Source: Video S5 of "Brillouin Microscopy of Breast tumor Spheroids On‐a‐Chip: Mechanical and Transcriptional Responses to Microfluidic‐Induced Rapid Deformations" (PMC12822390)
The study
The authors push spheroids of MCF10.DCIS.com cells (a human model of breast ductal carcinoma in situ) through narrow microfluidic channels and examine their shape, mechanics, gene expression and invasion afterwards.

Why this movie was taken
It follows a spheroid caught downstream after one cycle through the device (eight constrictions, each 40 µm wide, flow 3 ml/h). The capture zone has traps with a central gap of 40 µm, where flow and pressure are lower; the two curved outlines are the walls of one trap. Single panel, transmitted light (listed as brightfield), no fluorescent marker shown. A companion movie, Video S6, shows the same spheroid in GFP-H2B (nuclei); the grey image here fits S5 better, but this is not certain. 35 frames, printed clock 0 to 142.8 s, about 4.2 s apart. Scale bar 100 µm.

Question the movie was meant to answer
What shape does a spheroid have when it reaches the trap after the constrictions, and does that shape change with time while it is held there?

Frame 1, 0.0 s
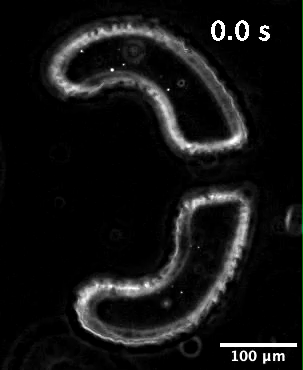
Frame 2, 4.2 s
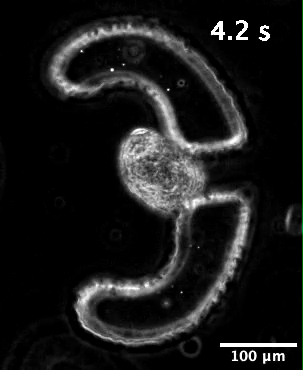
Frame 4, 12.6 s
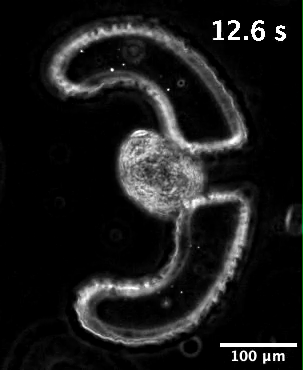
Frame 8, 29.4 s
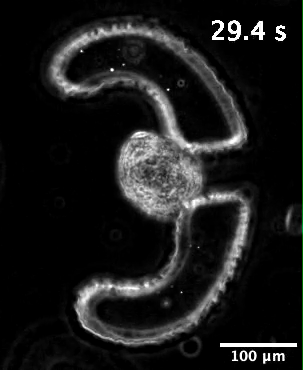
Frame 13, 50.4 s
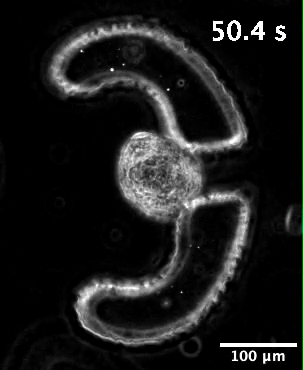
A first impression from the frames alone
The spheroid is still recovering from squeezing when it is caught, rounds within tens of seconds, then stops short of a circle. Seen: the length-to-width ratio falls from about 1.33 at 4.2 s to 1.25 at 12.6 s, 1.18 at 29.4 s and 1.15 at 50.4 s, then stays nearly flat to 142.8 s (notes' measurements). In the companion GFP-H2B movie nuclei converge along the long axis and spread across it, with almost all neighbours kept. Known: cell aggregates show fast elastic recoil and slower viscous rearrangement. Inference: this is a late elastic mode damped by friction inside the tissue, without cell rearrangement, and the plateau is either original shape, lasting deformation or wall constraint. The rounding answers the movie's question directly; its cause and the meaning of the plateau remain open.

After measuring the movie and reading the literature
Squeezed tumour spheroid rounds up within a minute
A clump of breast tumour cells just squeezed through narrow channels is still oval when caught and rounds up with a time constant of about 10-15 seconds, its nuclei moving together as one stretched body; the paper already plots this rounding for 21 such clumps.

Two things must be said first. The claimed stop short of a circle did not hold up, and the cause of the rounding cannot be tested with these movies: there is no unsqueezed spheroid in a trap, no 3D shape and no drug treatment during recovery.

What is real is the fast rounding. In brightfield the length-to-width ratio of the one spheroid goes from about 1.33 at 4.2 s to 1.24 at 12.6 s, 1.18 at 29.4 s and 1.15 at 50.4 s, with a time constant of 13-15 s. The nuclear movie of the same spheroid gives 1.40 falling to 1.19 by 29.4 s, time constant 10-11 s. Walls stay within 0.2 pixel and no frame repeats.

After that, the nuclear outline continues to about 1.11 at 142.8 s, while the brightfield value ranges from 1.11 to 1.18 with threshold. The spheroid also rolls slowly. A value near 1.11 lies inside the control range.

The body deforms as one piece to 50 s. All 34 detected bright nuclear peaks could be followed; they spread 12.7% across and close 6.1% along. Warping the whole nuclear image with that stretch raises its match from 0.75 (rigid) to 0.92, which rejects a simple tilt. Of 49 neighbour links, 43-46 are kept, above the 76% expected from random 2-pixel shifts. By frame 35 only 33-40 are kept, so nothing can be said about rearrangement later. Projected area rises slightly, which a simple elongated body would not do.

In Video S4, 8 of 11 followed sites round within seconds of being caught whichever aspect correction is used; three do not show it, for two of them probably through poor segmentation.

The paper reports the result. Its text says spheroids arrive elongated and recover within 10-20 s, citing these videos, and Fig. S11b plots it for 21 spheroids after one cycle and 14 after four. That plot, like this movie, suggests completion takes nearer one to two minutes. Lasting change is not excluded: the 1-cycle difference from controls at 130 s is p=0.070, and central nuclei stay slightly elongated after four cycles, p=0.024.

Outside the paper, mainly elastic retraction over tens of seconds is known for aspirated spheroids, and solid and hollow ovarian spheroids differ in recovery after a narrow channel. What remains new is a time constant and near-uniform nuclear motion, in one spheroid. That is ordinary viscoelastic recoil, most likely, and scored low.

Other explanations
1. Rigid tilt alone: predicts an unchanged short axis and no coherent stretch. Short axis +10%, nuclei spread 12.7%, affine beats rigid 0.92 to 0.75. 0.04 for the first 50 s; a roll does contribute later.
2. Unloading when flow stops (Methods: flow halted after capture). In S4, with spheroids still arriving, 8 of 11 sites already fall, but S4 cannot separate channel memory from impact on the trap. 0.1 as main cause.
3. Wall constraint sets the end value: contact is visible, but GFP reaches 1.11. 0.15.
4. Lasting deformation: at 130 s group ratios do not differ significantly from controls (p=0.070 after 1 cycle, 0.446 after 4), nor at 20 min (p=0.773). The 1-cycle p is borderline, and after 4 cycles central nuclei remain slightly elongated against controls (p=0.024; periphery p=0.74). 0.15.
5. Segmentation, drift or focus artefact: excluded for the fast phase by two channels and several thresholds; likely cause of the flat late brightfield curve.

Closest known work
PMC12822390 (source, opened): same effect and movies, ratios pooled over time; lacks tau and nuclear tracking. PMC10045894 (opened, passages), nearest outside paper: spheroids in an aspiration chip (three lines, MCF10A among them) retract in a mainly elastic way over tens of seconds; same time scale and reading, but an aspirated tongue, not a whole squeezed spheroid. PMC11949850 (opened, passages): ovarian spheroids leaving a narrow channel; hollow ones recover fast, solid ones slowly and incompletely, with image velocimetry and simulated rearrangement; differs in cell type. PMC11061759: search summary only, not opened. What is left as new: tau and near-affine nuclear motion in one spheroid.

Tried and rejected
Rigid tilt alone. Wall drift, duplicate frames, a true plateau. Loss of nuclei by the tracker as a source of bias: none lost at cutoffs 0.4-0.85, but detection covers only bright peaks and link retention depends on template size. S4 rates and amplitudes: image is stretched, the bubble calibration was inconsistent, segmentation merges with traps, and site A at the stricter threshold and site I are not usable; S4 is used for direction only. Volume balance cannot be tested in 2D.

